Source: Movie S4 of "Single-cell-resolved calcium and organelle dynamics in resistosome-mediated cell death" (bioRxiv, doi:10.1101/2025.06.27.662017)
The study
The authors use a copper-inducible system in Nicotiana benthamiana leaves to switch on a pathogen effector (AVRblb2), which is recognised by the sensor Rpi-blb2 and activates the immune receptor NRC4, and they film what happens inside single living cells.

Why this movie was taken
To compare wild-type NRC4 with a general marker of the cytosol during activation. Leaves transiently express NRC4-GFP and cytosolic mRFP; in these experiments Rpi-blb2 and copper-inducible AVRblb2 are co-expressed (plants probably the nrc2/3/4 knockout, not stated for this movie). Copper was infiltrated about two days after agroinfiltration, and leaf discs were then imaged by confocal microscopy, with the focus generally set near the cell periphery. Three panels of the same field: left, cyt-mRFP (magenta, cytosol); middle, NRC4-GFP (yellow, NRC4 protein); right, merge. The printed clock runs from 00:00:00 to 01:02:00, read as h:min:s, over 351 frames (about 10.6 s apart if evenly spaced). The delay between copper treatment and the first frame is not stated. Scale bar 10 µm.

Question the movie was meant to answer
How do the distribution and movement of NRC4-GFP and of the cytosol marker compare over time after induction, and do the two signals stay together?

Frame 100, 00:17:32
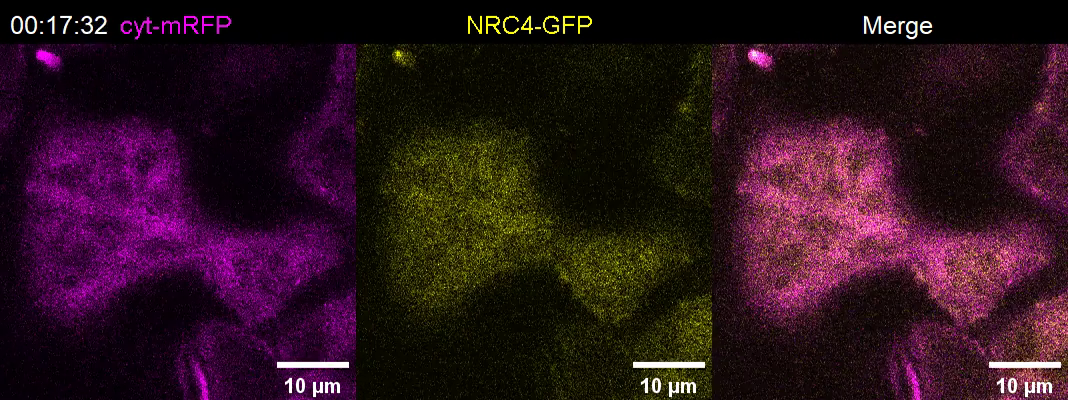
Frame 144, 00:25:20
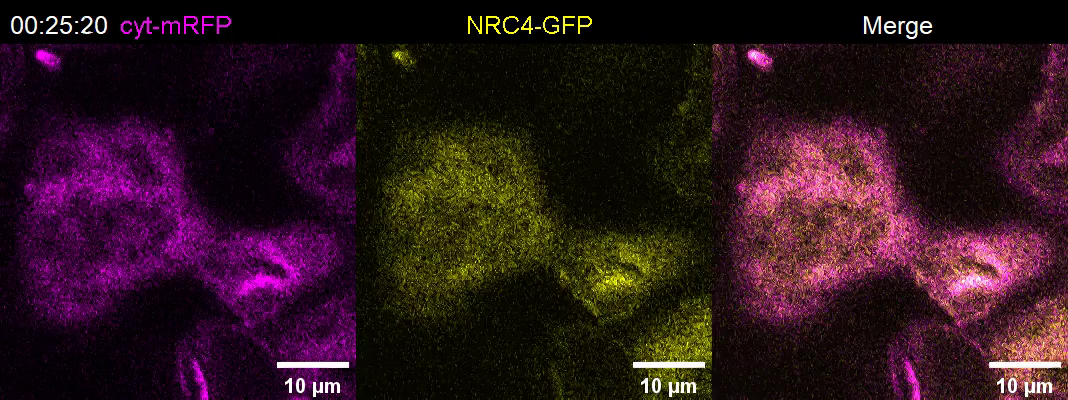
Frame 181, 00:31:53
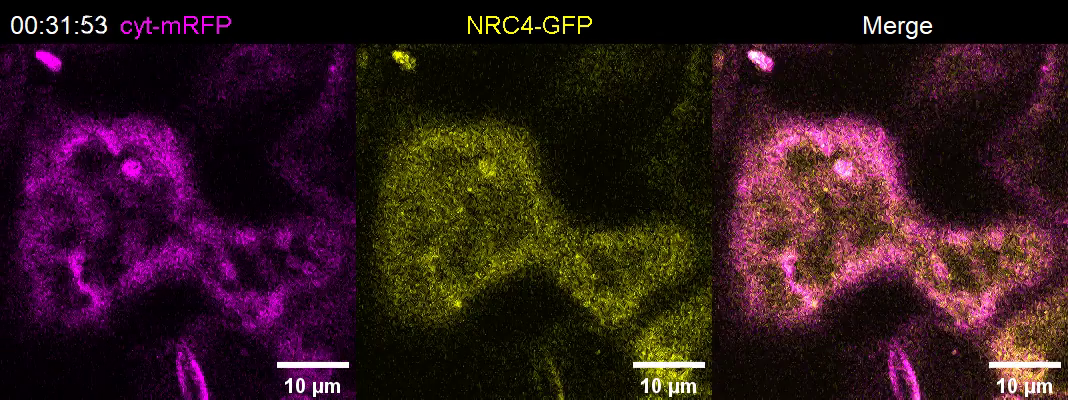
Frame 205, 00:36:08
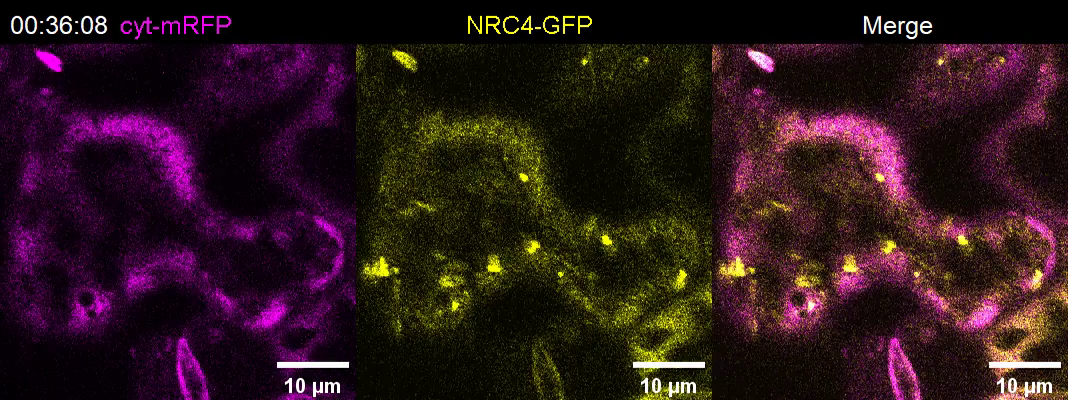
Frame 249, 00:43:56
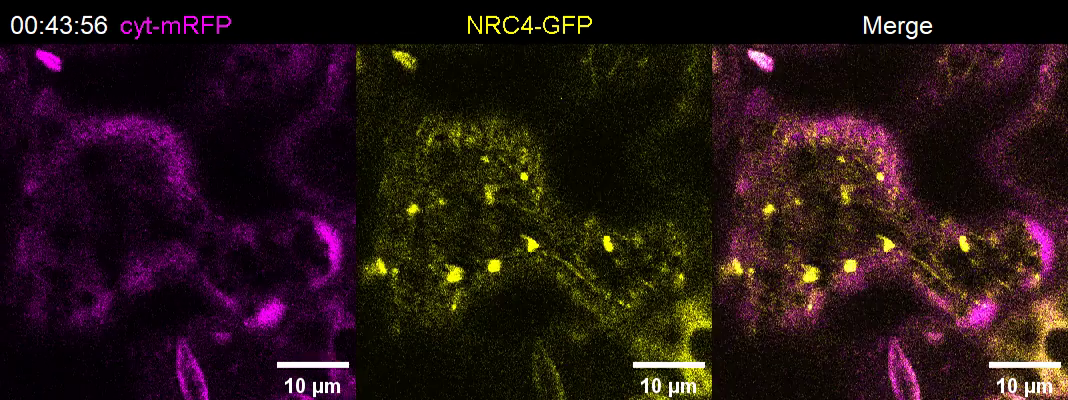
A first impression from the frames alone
Cytoplasmic streaming stops before most NRC4 clusters grow and well before vacuolar leakage. Seen: the cytosolic pattern rearranges every ~10 s for half an hour, slows from about 30:45 and repeats almost unchanged from about 32:25-32:35. One fixed NRC4 spot is present at about 32:25, but most large clusters grow between 33:40 and 35:00, and mRFP first appears in the dark interior only at about 48:20. Inference: an early signal, perhaps calcium entry through resistosomes too small or dispersed to see, stops actin-myosin transport before large NRC4 clusters exist. Large clusters would then be a late product, possibly helped by the loss of stirring. Alternative: deeper focus around 32:15-32:45 hid earlier small clusters. This is one cell, and calcium and actin were not imaged.

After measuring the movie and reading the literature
Cell contents slow before immune-receptor clusters become bright
In one dying leaf cell the flowing cytoplasm slows about one to two and a half minutes before clusters of the immune receptor NRC4 emerge and well before the vacuole leaks, an order that the source paper already reports for several organelles.

What cannot be settled comes first. Whether calcium stopped the flow, and whether the stopped flow built the clusters, is untested: neither calcium nor actin was imaged in this cell and nothing was perturbed. What follows is an order of events in one cell.

A living leaf cell stirs its contents along actin. For the first half hour this cell's cytosolic pattern is remade within about a minute (64 s correlation 0.16-0.32 in the body). From about 30:17-31:10 the pattern becomes steadier in body and lobe, and by 32:35 consecutive images match at 0.94 or better. It is a slowing over about two minutes.

Fixed NRC4 spots emerge during it. Early spot positions are at chance to frame 178, detectable at 179 (31:32), unmistakable at 187 (32:57); later spots grow to about 35:05. Slowing leads first detection by 0.7 min (body) and 2.5 min (lobe), and half-brightness by 2.3 and 3.5 min. Complete freeze does not precede the faintest spots. The focal dip at frames 181-186 is too late to create this order. mRFP reaches the dark interior some 15 min later.

As slowing starts, NRC4-GFP fills mRFP-poor areas, which I read as membrane enrichment; no membrane marker was present.

Other movies support cluster growth after slowing, less firmly cluster birth after slowing. In S11 and S14, 7 of 7 regions stabilise 1.5-3.9 min before spots reach half brightness, but only 4 of 7 stabilise before first detection, and a looser detector gave 0 of 7. Regions are hand-drawn boxes, not segmented cells, and other structures cross them. In S6, 1 of 1 region, calcium peaks about 8 min before spots clearly rise. In S2, NRC4-AAA puncta last while the cytosol still changes, though more slowly than at first, so a full freeze is not required for that mutant's puncta.

The paper already contains the finding: streaming stops at puncta onset in this movie; endosomes, Golgi, mitochondria, ER and actin stop 2-4 min before puncta; calcium peaks first; large puncta are post-activation clusters (figures 3-6, S7, S9, S11, S15). Figure S3E plots only colour correlation here. My addition is a per-frame flow measure in one cell. My ER time in S14, 1.1-1.3 min before puncta, is shorter than the paper's four. The searches showed no other report of this order; an opened paper on developmental death puts the end of streaming at tonoplast rupture.

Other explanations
These overlap and need not sum to one.
1. First clusters form at the same time as, or before, the slowing, and the lead reflects the time they take to brighten (0.3). For: checks onset results; full freeze at frame 185 follows faint spots at 179. Against: half-rise lead in 9 of 9 regions, this movie included; spot positions at chance until 178 here. The early outside onsets may come from streaming strands or plastids crossing the spot positions.
2. Loss of stirring is required for clustering (0.05), or helps large wild-type clusters (0.07). Against the first: NRC4-AAA spots persist in S2 while mRFP patterns still change (late correlation falls 0.88 to 0.56 over lags 1-20 frames, about 6-130 s; frozen S4 0.95 to 0.89 over 106 s). Counter-evidence: S2 mRFP also became steadier, from 0.74 to 0.88 at lag 1, so partial slowing or signal-quality change is possible. The second is untested.
3. Refocusing hid earlier clusters (0.05). Against: shallow frames 173-178. Out-of-plane clusters cannot be excluded without z-stacks.
4. Light damage (0.05). Against: S2 continues streaming; no unilluminated control.

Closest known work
Nearest: the source preprint 10.1101/2025.06.27.662017 (opened, text passages and figures). Same order and proposed mechanism; left as new is only a per-frame measure of cytosolic flow in S4, refining "at the onset" by about 1-2.5 min in one cell. PMC3466136 (opened, passages): lace plant developmental death; streaming said to stop at tonoplast rupture, whereas here slowing precedes leakage by about 15 min. PMC11467418 (opened, passages): an NLR acting at the vacuole; the word search for streaming or movement returned nothing relevant. PMC10410763, PMC9975940, PMC7154820: search openings only, not opened.

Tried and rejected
Raw local-maximum counts were noise-dominated. The first S11 and S14 spot indices were contaminated by the scale bar and plastids, so regions were redrawn. A z-score detector gave leads of 0 to -2.6 min in all 7 regions; spots already present at the start were then removed and the same detector applied to S4, giving half-rise leads positive in 9 of 9 and first-detection leads positive in 6 of 9 (negative: S11 upper -2.6, S11 right -0.4, S14 lower-left -2.9 min). Both are reported because the detector was changed after the adverse result. S6 motion was not usable: RCaMP pattern correlation is 0.92-0.98 throughout.

